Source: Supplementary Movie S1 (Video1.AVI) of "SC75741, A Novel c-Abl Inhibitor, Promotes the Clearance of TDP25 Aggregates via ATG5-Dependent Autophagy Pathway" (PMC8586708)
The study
The authors screen drugs and bioactive compounds on cultured human H4 cells carrying a doxycycline-inducible GFP-TDP25 reporter (line H4GT25). TDP25 is a C-terminal fragment of TDP43, an ALS-related protein that can form cytoplasmic aggregates. They then study one compound, SC75741, a known NF-κB inhibitor.

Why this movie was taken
To follow GFP-TDP25 aggregates in living cells. Cells were given 1 μg/ml doxycycline for 24 h, then 5 μM SC75741, and imaged on a Nanolive 3D Cell Explorer (60×, depth of field 30 μm). The methods state one image every 30 s for 720 min. Yellow-green is presumably GFP-TDP25, overlaid on a grey label-free image of the cells. Single panel, no printed clock, label or scale bar. The first and last frames look different; whether the file is one continuous field or joined clips, perhaps with a control, is unsure. The frame count does not match the stated interval, so time per frame is unknown.

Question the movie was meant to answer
What happens to the number and size of GFP-TDP25 aggregates over time in cells given SC75741?

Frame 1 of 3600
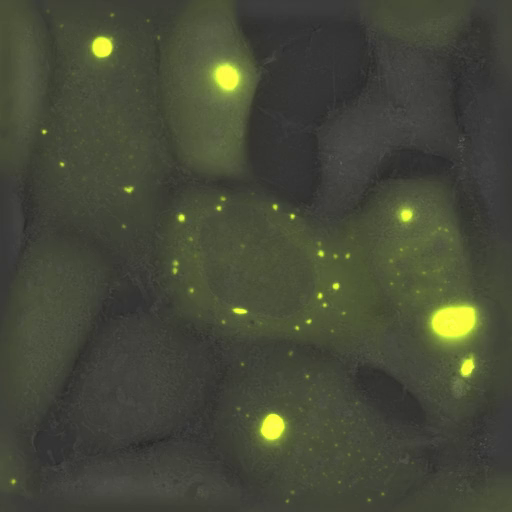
These H4 cells, a human neuroglioma line, make GFP-TDP25 on doxycycline. TDP25 keeps TDP43's aggregation-prone, glycine-rich C-terminal region but lacks its nuclear localization signal, so in other work it builds up and clumps in the cytoplasm. The load in each cell should reflect synthesis, assembly and fusion of small clumps, and removal by the proteasome and autophagy. SC75741 could shift any of these, and the movie asks whether existing aggregates shrink, disappear, merge or keep growing.

After about a day of induction, aggregation is established but differs from cell to cell. The central cell holds many small, separate puncta in the cytoplasm around a nucleus with slightly less diffuse reporter. A cell below it pairs one large, compact inclusion with a scatter of fine specks, and a cell above has one big inclusion, strong diffuse reporter and almost no specks. Other neighbours show only diffuse or very weak signal, probably from uneven expression. Specks beside large inclusions would fit collection of small clumps into an aggresome-like deposit, but direct growth in place is equally possible from one frame. The largest inclusions look saturated, so their area is a safer guide than their brightness. No drug effect can be judged yet.

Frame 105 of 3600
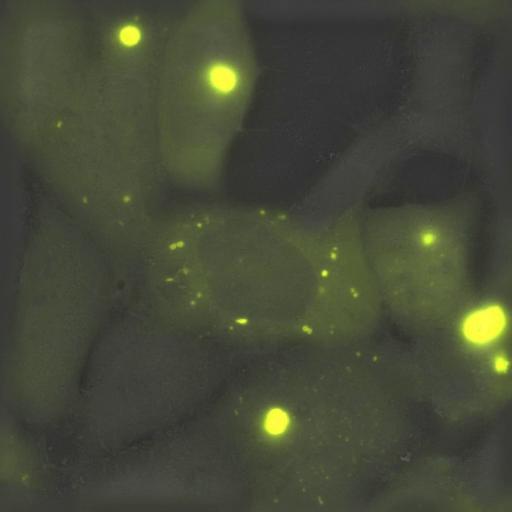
The cells lose many of their faint GFP-TDP25 specks while every large inclusion survives. Distinct puncta around the central nucleus fall from about 25 to 17, and the fine specks in the right-hand and lower cells thin out more steeply. The brightest puncta stay visible, and diffuse reporter barely changes. Fixed debris keeps its contrast, so drift of the whole focal plane is an unlikely cause. Removal, merging into brighter neighbours, or specks leaving focus as the cells reshape all remain possible. The large inclusions keep roughly the same area; such deposits are gel-like and exchange protein slowly in neurons (PMC9171420), so any drug effect on them may need longer to show.

The surviving puncta are mobile. Around the central nucleus they shift relative to one another, and apparent pairs form and resolve across the cell together, so many are probably two positions of one moving particle blended in a frame rather than contacts. Diffusion, motor transport or cytoplasmic flow could move them.

The cells stay alive and motile: one neighbour draws out into a thin extension as a gap opens beside it. Clearance is suggested for specks only, and not established.

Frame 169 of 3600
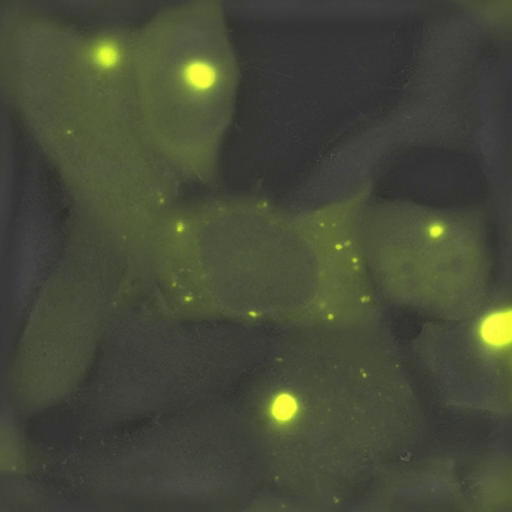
Aggregates are still being moved rather than cleared. In the central cell, puncta on the right flank drift away from an almost stationary nucleus toward the cell edge, with neighbouring puncta keeping similar spacing. That pattern suggests cytoplasm flowing or spreading in bulk, although motor transport remains possible.

The close pairs noted earlier now look less like contacts: puncta across this cell become single and double again nearly in step, so many doublets are probably motion captured within, or blended between, exposures. Fusion remains unshown.

In the cell to the right, the inclusion sharpens while the fine specks nearly vanish, which weakens blur as the explanation for their loss. Dissolution or capture by the inclusion is possible, but specks in another plane would also disappear. The upper-left inclusion dims and blurs as its cell shifts, so defocus is likelier than disassembly.

Neighbours pull apart, opening a gap below the right-hand cell. The largest inclusion and its companion move partly or wholly out of view, so their loss is not clearance.

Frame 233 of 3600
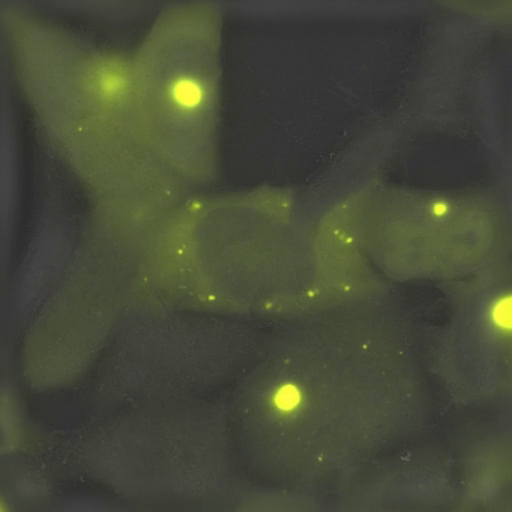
The cells are pulling in and reshaping, and their aggregates are carried along. In the central cell, puncta at the lower right move back toward the nucleus, while the bright one at the upper left slides along the nuclear margin. The outward drift noted earlier was therefore not a lasting trend. Reversible cytoplasmic flow fits, though the differing directions leave room for motor transport. Fewer puncta are distinct on the right flank, but that region also narrows, so crowding or movement out of focus could explain this without fusion or clearance.

The upper-left inclusion fades progressively into a broad halo while its cell narrows and a small punctum in the same cell stays sharp. The inclusion has probably moved to another depth as the cell thickens; dissolution is less likely but not excluded, because diffuse signal there also rises slightly.

The other large inclusions remaining in view keep their compact shape and similar area, so no general disassembly is evident.

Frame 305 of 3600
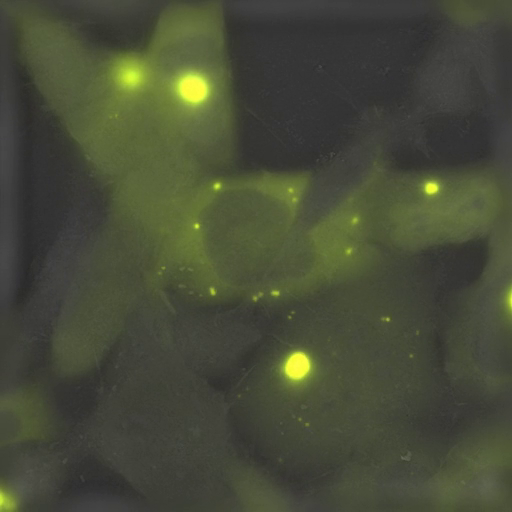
The cells keep migrating and reshaping, and their compact GFP-TDP25 inclusions travel with them intact. In the lower cell, the inclusion and its fine specks advance together toward the central cell while debris nearby stays put, so this is real cell movement rather than stage drift. The right-hand cell narrows as the gap beneath it widens, yet its inclusion barely changes in area.

The upper-left inclusion regains a bright core at its earlier site, so its previous fading was mostly a change of depth, and dissolution now looks unlikely.

In the central cell, two right-flank puncta turn around each other, draw closer and end as one spot. This is the best candidate for fusion so far, but the spot is no brighter than its precursors, so overlap or loss of one from focus remains possible. Puncta along the lower nuclear margin also shift past an almost steady nucleus, which fits motor transport or local flow. Clearance is still not evident.

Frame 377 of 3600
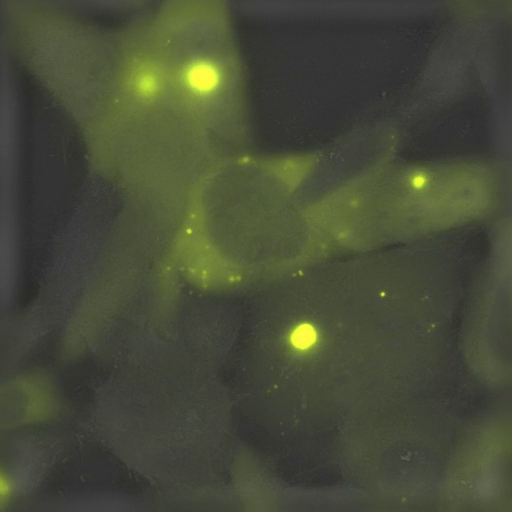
The cells are still migrating and carrying their GFP-TDP25 inclusions intact. The lower cell's inclusion advances steadily toward the central cell with little change in area and its fine specks remain separate, so neither dissolution nor capture by the inclusion is shown.

In the central cell, puncta along the lower nuclear margin move toward the lower-left cytoplasm while the nucleus shifts the opposite way. This opposed motion argues against simple whole-cell drift and fits cytoplasmic flow or motor transport. Puncta on the upper and right sides lose sharpness late and nearly together, becoming dim and broad. That region has probably moved to another depth as the cell changes shape; partial dissolution is less likely. A narrow gap opens along its lower border with the neighbours.

The upper-left inclusion dims again, like its earlier reversible fading, and the right-edge inclusion leaves view. Many doublets again appear and resolve together, which weakens the earlier fusion candidate. Clearance remains unshown.

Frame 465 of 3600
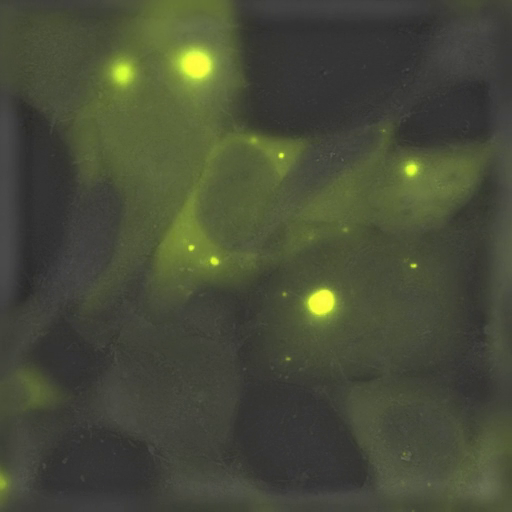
The central cell now consolidates its small GFP-TDP25 aggregates into fewer, larger ones. In the lower-left cytoplasm, scattered puncta first gather into a tight group beside the nucleus, then drop to two that are larger and brighter than most of their precursors and stay that way to the end. This is the strongest case for coalescence so far. Contraction of this cytoplasm could bring the puncta together, with or without motor transport, and tight clustering below resolution would look like fusion. Loss of some from focus could contribute but would not by itself enlarge the rest.

The lower cell may be doing the same: two specks to the right of its inclusion approach and end as roughly one, while other fine specks disappear. Its inclusion stays compact with little change in area, so capture or clearance is not shown.

A blurred punctum above the central nucleus sharpens again and the upper-left inclusion brightens, supporting depth change over dissolution. On the right flank, puncta remain faint as the lower cell advances into that region.

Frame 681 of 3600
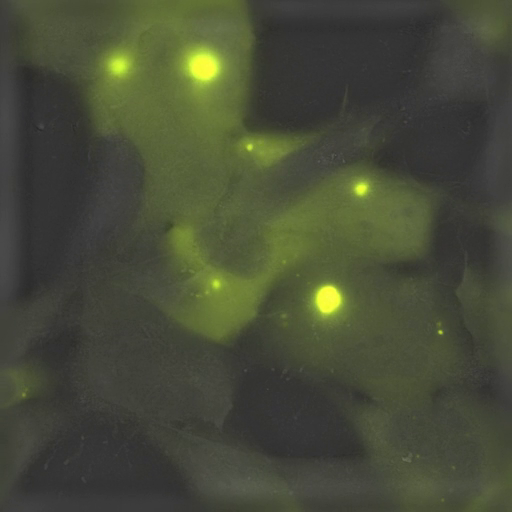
The central cell is migrating, and its small GFP-TDP25 aggregates keep consolidating into fewer ones. Its nucleus moves away from the upper neighbour while the cytoplasm ahead spreads into a broad lobe, leaving a narrow trailing region behind. Neighbours press in and partly overlap it, so the move probably combines its own traction with crowding.

About a third of the way through, the two lower-left puncta close up and become one. That spot covers roughly two to three times the area of the separate puncta that gathered there, and it holds this size for more than a hundred frames, which strengthens the coalescence case. It is hardly larger than the bigger of the final two, however, so the second may be hidden or out of focus. Only near the end does the merged spot dim and broaden, most simply through a change of depth. Puncta in the trailing cytoplasm also fall from two to one, apart from doublets that probably blend successive positions.

The right-hand cell carries its inclusion inward, and the lower cell's inclusion keeps its area. A small bump appears on that inclusion, then goes, which could be speck capture or chance overlap. Compact inclusions therefore still resist clearance.

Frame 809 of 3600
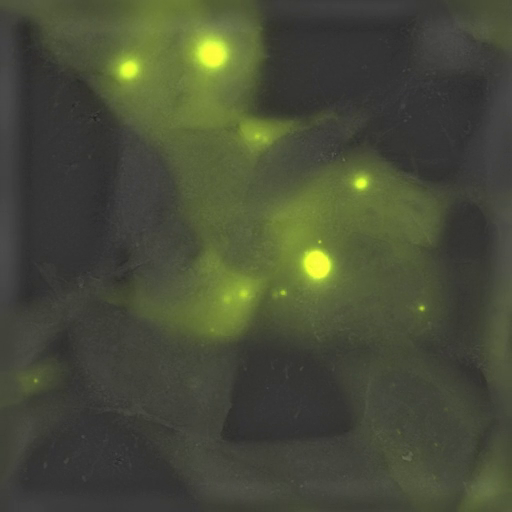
The lower cell is migrating up against the central cell, and its large GFP-TDP25 inclusion comes along with little change in area. Its rear and outer edges pull in behind it. A small punctum arrives beside that inclusion and wanders along the flank facing the central cell, dipping below the inclusion and coming back, while a fainter speck hovers on the upper side. Neither is clearly captured. Nearness alone therefore does not ensure merging, which weakens the idea that this inclusion readily sweeps up small aggregates.

In the central cell, cytoplasm beside the nucleus withdraws and redistributes toward the lower lobe. The merged punctum there regains the size and brightness it had before it dimmed, so that dimming was mostly a change of depth and the coalesced aggregate has lasted. The trailing punctum likewise blurs and returns, another sign that loss of visible puncta need not mean removal. Both appear doubled at the end, at the same moment, which is best explained by blending of successive positions rather than separation.

The upper cell's left inclusion sharpens again, consistent with depth change. Clearance is not established.

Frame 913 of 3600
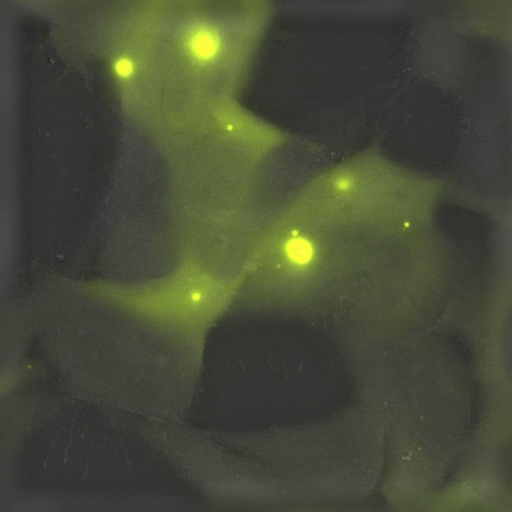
The lower cell is moving a small GFP-TDP25 punctum around its large inclusion without merging the two. The punctum starts on the side facing the central cell, passes along the inclusion's flank and ends against its upper edge, still distinct. The speck first seen there fades, so these are different particles. The path suggests motor transport or flow around a bulky obstacle. Contact now makes docking or capture plausible, but depth overlap is possible and the inclusion's area barely changes. A more distant speck travels toward the right-hand inclusion, which dims and broadens, probably through defocus.

In the central cell, the paired lower puncta become one compact spot, double briefly, then reunite while other doublets come and go. This favours motion captured between exposures over the separation suggested earlier. The trailing punctum also sharpens to one spot as nearby cytoplasm spreads, while the lower lobe withdraws and the neighbouring gap widens. Persistent inclusions again argue against rapid clearance.

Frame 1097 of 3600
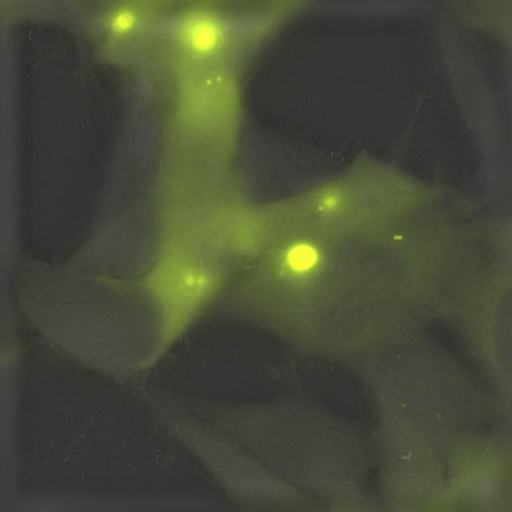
The lower cell is still shuttling small GFP-TDP25 aggregates around its large inclusion. The contact proposed earlier as docking does not hold up as stable capture: the punctum on the inclusion's upper edge drops from view, and a similar one appears on the side facing the central cell, clear of the inclusion. That one drifts back and is no longer distinct by the end, so late capture, overlap or defocus all remain possible. A finer speck moves toward the right-hand inclusion and ends beside it, a directed path that suggests motor transport or flow. The large inclusion keeps its area.

The upper-left inclusion briefly becomes two equal, dim discs and then one again. True splitting and refusion is unlikely; motion blended between exposures explains it, and probably the simultaneous doublets in the central cell too.

The central cell pulls in its trailing flap and its sideways extension, while its lower lobe stretches along the gap. Diffuse reporter brightens in the retracting cytoplasm, probably because it thickens. Clearance remains unshown.

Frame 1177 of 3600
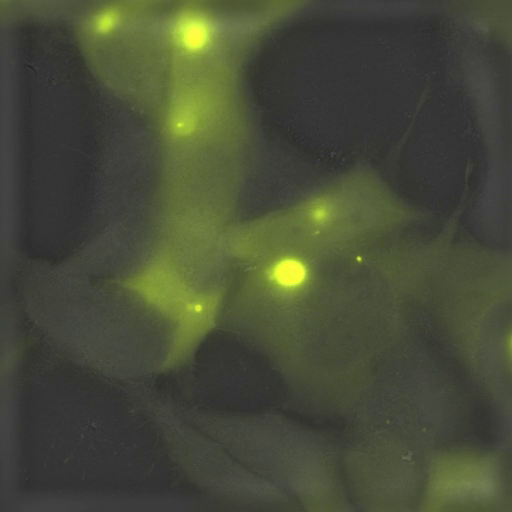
The lower cell keeps moving small GFP-TDP25 aggregates around without adding them visibly to its large inclusion. A punctum, sometimes doubled, emerges on the side facing the central cell, moves clear, then returns until only a slight bump remains on the inclusion's edge. This repeats the earlier excursion, so contact is probably reversible, though late capture remains possible. The speck beside the right-hand inclusion separates again, so its approach was not capture. Another speck travels inward from the right faster than the inclusion itself shifts, which fits motor transport or local flow.

In the central cell, the trailing punctum moves deep into the cell body with a bright, rounded patch. That patch could be thickened cytoplasm or a defocused aggregate. The lower punctum shifts toward the gap, still alternating between single and double.

The lower cell spreads over part of that gap, and its inclusion keeps its area. An inclusion appears at the right edge, possibly the one that left earlier. Clearance is still not shown.

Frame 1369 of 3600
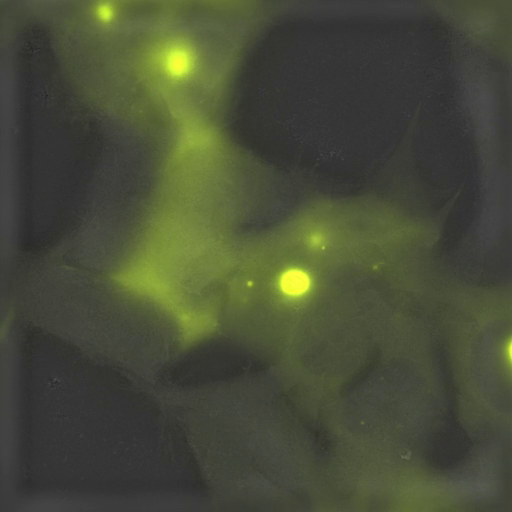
The central cell loses its last two distinct GFP-TDP25 puncta while diffuse reporter brightens through its body. The upper one blurs, returns, then disappears as the surrounding bright patch narrows against the neighbouring cell. The lower one dims more gradually, through a weak doublet, as its lobe retracts from the gap. This is the strongest hint of small-aggregate loss so far, and dispersal could contribute to the diffuse rise. However, the cell is contracting and softening in outline, so thicker cytoplasm and a depth change could explain both; earlier puncta have vanished and returned.

In the lower cell, a similar punctum reappears beside the large inclusion and ends well clear of it, weakening the late-capture idea. The inclusion itself stays compact, with little convincing change in area. The right-hand inclusion brightens, then dims as its cell draws in its upper edge, most simply through focus. Any loss is therefore limited to small puncta, and clearance remains unproven.

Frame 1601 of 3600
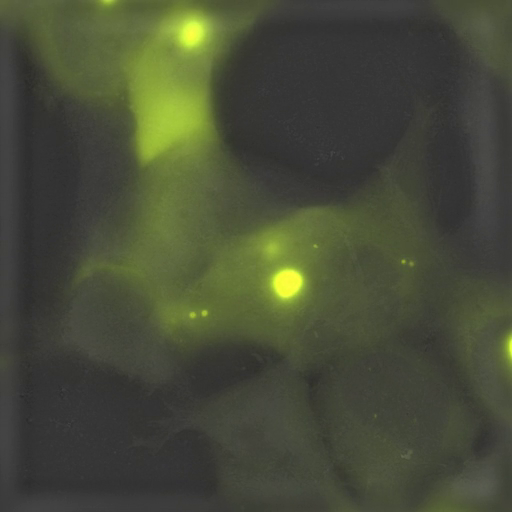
The central cell is probably sliding into overlap with the upper cell. The small bright patch at their junction widens steadily and spreads toward the upper inclusion, keeping a sharp lower border like a cell margin. Diffuse signal from two stacked cells adds up, so this need not mean new TDP25 synthesis, although thickened cytoplasm could contribute.

The rest of the central cell dims, undoing its earlier diffuse rise. That makes aggregate dispersal a weaker explanation for the rise and fits cytoplasm redistributing or thinning. Near its lower lobe a punctum brightens briefly, then fades, so the loss noted earlier may have been partly a focus effect.

In the lower cell, the punctum beside the large inclusion appears to travel outward and ends, as a doublet, far from it near the gap, although it could belong to the overlapping central cell. The dim, blurred aggregate moves around the large inclusion without merging. That inclusion keeps its area, so clearance remains unshown.

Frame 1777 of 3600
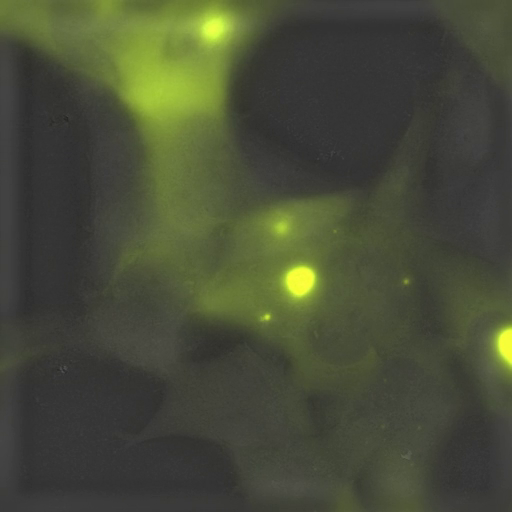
The upper cell is probably drawing back its margin over the central cell. The pointed lower edge of the bright overlap withdraws, straightens and softens, while the dimmer cytoplasm beneath remains as a narrowing column. An edge that moves separately from what lies below it supports stacked cells, while the late softening leaves room for thickened cytoplasm. Diffuse reporter also brightens farther into the upper cell, more likely through redistribution or thickening than new synthesis.

The lower cell pulls in its side facing the central cell and spreads a lobe over the neighbour below. The punctum that had travelled outward resolves from a doublet to one spot, so the pair was probably one moving particle rather than two that merged. It dims, then returns along the gap margin much farther than the inclusion shifts. That return favours its belonging to the lower cell and fits retraction flow, with or without motor transport. Meanwhile the blurred aggregate sharpens slightly and moves away from the inclusion. The inclusion keeps its area, so neither capture nor clearance is shown.

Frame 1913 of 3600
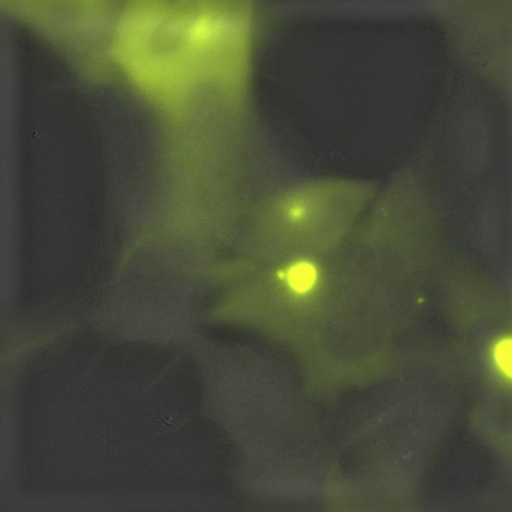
The lower cell brings the mobile GFP-TDP25 punctum in from its margin to its large inclusion. The punctum first slides outward along the gap edge, then turns back and covers most of the distance late, ending against the inclusion's flank. The inclusion barely shifts meanwhile, so this looks like motor transport or local flow rather than whole-cell movement. The two remain distinct, and earlier contacts reversed, so this is docking or overlap at most.

The blurred aggregate sharpens slightly and moves farther from the inclusion, while a dark cleft opens between its lobe and the cytoplasm to the right. That lobe may therefore belong to an overlapping cell, which would explain why the two never merge.

The neighbour below withdraws its pointed margin, leaving fine straight lines, probably retraction fibres. The upper cell's bright cytoplasm gathers around a dimmer nucleus as its inclusion blurs, most simply through depth change. The large inclusion keeps its area, so clearance is still not shown.

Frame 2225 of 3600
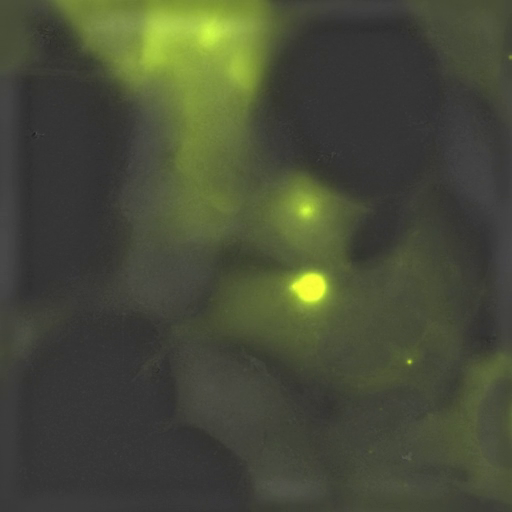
The lower cell again sends its mobile GFP-TDP25 punctum out and back without lasting capture. The punctum leaves the large inclusion's flank early, pauses out in the side lobe, then returns in the second half, often as a doublet, and ends as a bump on the inclusion. The earlier docking was therefore reversible, and this contact may be too. Transport or local flow fits. On the other side of the nucleus, a fine speck drifts steadily along the nuclear margin, much farther than the inclusion shifts.

The lobe holding the blurred aggregate shrinks and brightens around it as the cleft widens into a clear gap, and aggregate and inclusion end farther apart. This strengthens the case for a separate cell.

The upper cell's diffuse reporter extends down over the central column, probably as its margin spreads again or cytoplasm thickens. The right-hand inclusion slides out of view, so its loss is not clearance. The large inclusion keeps its area apart from the bump.

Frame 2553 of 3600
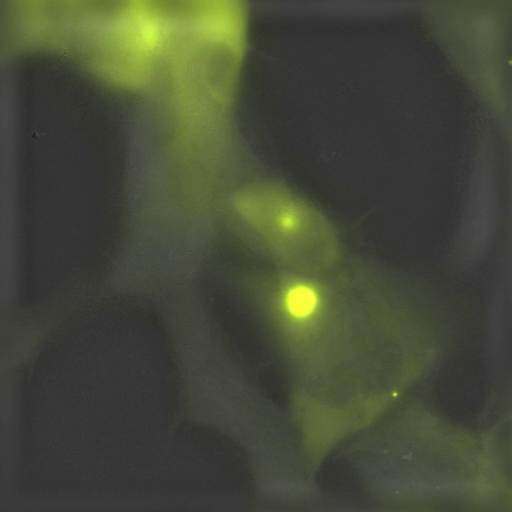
The lower cell is changing direction, and its large GFP-TDP25 inclusion grows after a small punctum disappears into its edge. The punctum first rocks at the rim, standing briefly clear before it is drawn back. Its bump then flattens, the outline stays angular for a while, and the inclusion rounds up with roughly a tenth more area, which it keeps. Nearby diffuse signal rises at the same moment but falls back again, so brighter surroundings alone do not explain the gain. This is the best case for capture so far, although depth overlap, saturation or a small focus change could contribute, and the gain seems large for one punctum.

The cell draws its side away from the central column, opening a dark gap, while pulling in its opposite flank and extending a tapered lobe between the neighbours below. Its nucleus moves toward that lobe, farther than the inclusion does. The fine speck moves with the lower margin, blurring midway before sharpening again, so its dimming was depth change.

The blurred aggregate's lobe becomes a sharply bordered, elongated body with a dimmer oval that may be a nucleus, supporting a separate cell. The upper cell spreads sideways, carrying its blurred inclusion away from an emerging nucleus-like oval.

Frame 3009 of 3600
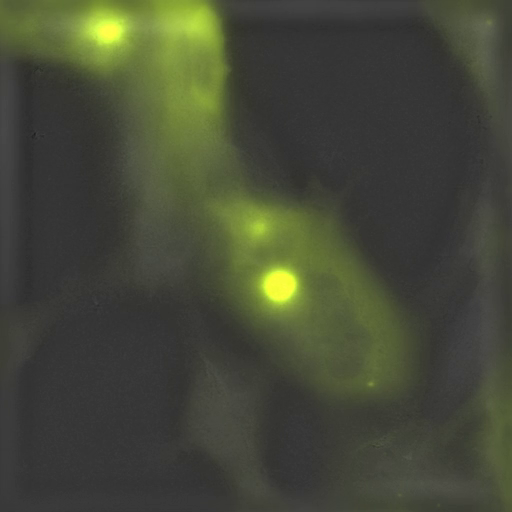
The lower cell retracts and rounds into a compact oval, a shape change that probably thickens it and would explain why its diffuse reporter brightens without new synthesis. Its tapered lobe withdraws first, then its side flank pulls in, while the inclusion shifts only slightly toward the upper cell. The mobile punctum still does not re-emerge, which is consistent with capture. The inclusion's outline even ends slightly larger, although saturation and brighter surroundings could account for that.

The fine speck dims as the lobe retracts but persists beside the nucleus, so focus or partial shrinkage fits better than clearance. The blurred aggregate dims and broadens as the border between its body and the lower cell fades, leaving one smooth outline around both. Yet the dim, nucleus-like oval beside that aggregate is still there at the end, separate from the lower cell's own larger nucleus. Two closely overlapping cells therefore remain the simplest reading, while a joined cell with two nuclei could look the same.

The upper cell's inclusion sharpens and brightens as it moves sideways, confirming that its earlier blur was not dissolution. Large inclusions still resist clearance.

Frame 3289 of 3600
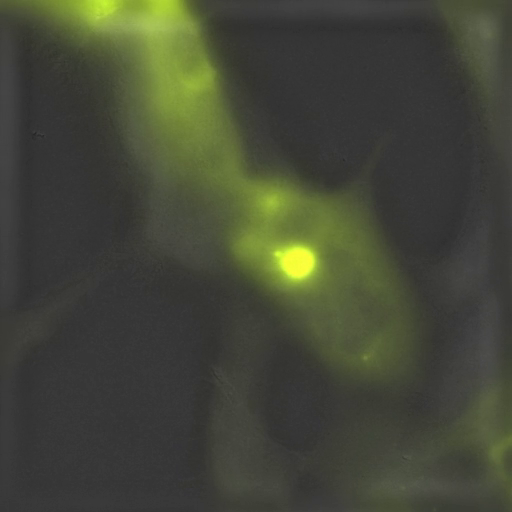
The lower cell moves toward the upper cell and brings its aggregates along, and what looked like capture by the large inclusion now appears incomplete. The inclusion stays smooth for most of the interval. A slight bump then forms on its side facing the gap and ends as a small, distinct GFP-TDP25 speck at its edge. This may be the mobile punctum re-emerging from above or below, which weakens the capture case; a newly arrived speck or a shed fragment is also possible. The inclusion nearly keeps its area.

The blurred aggregate advances with the inclusion at nearly constant spacing, so the two bodies move as one unit. A shared cell would do this, but so would two tightly attached cells, and the dim, nucleus-like oval between the aggregates persists. Stationary debris shows this is cell movement. The rear margin draws up while a thin process lengthens at the opposite shoulder, probably a protrusion or retraction fibre. The fine speck moves with the rear, ending fainter and less compact, so focus or partial loss remains possible.

The upper cell carries its inclusion partly out of view, which is not clearance.

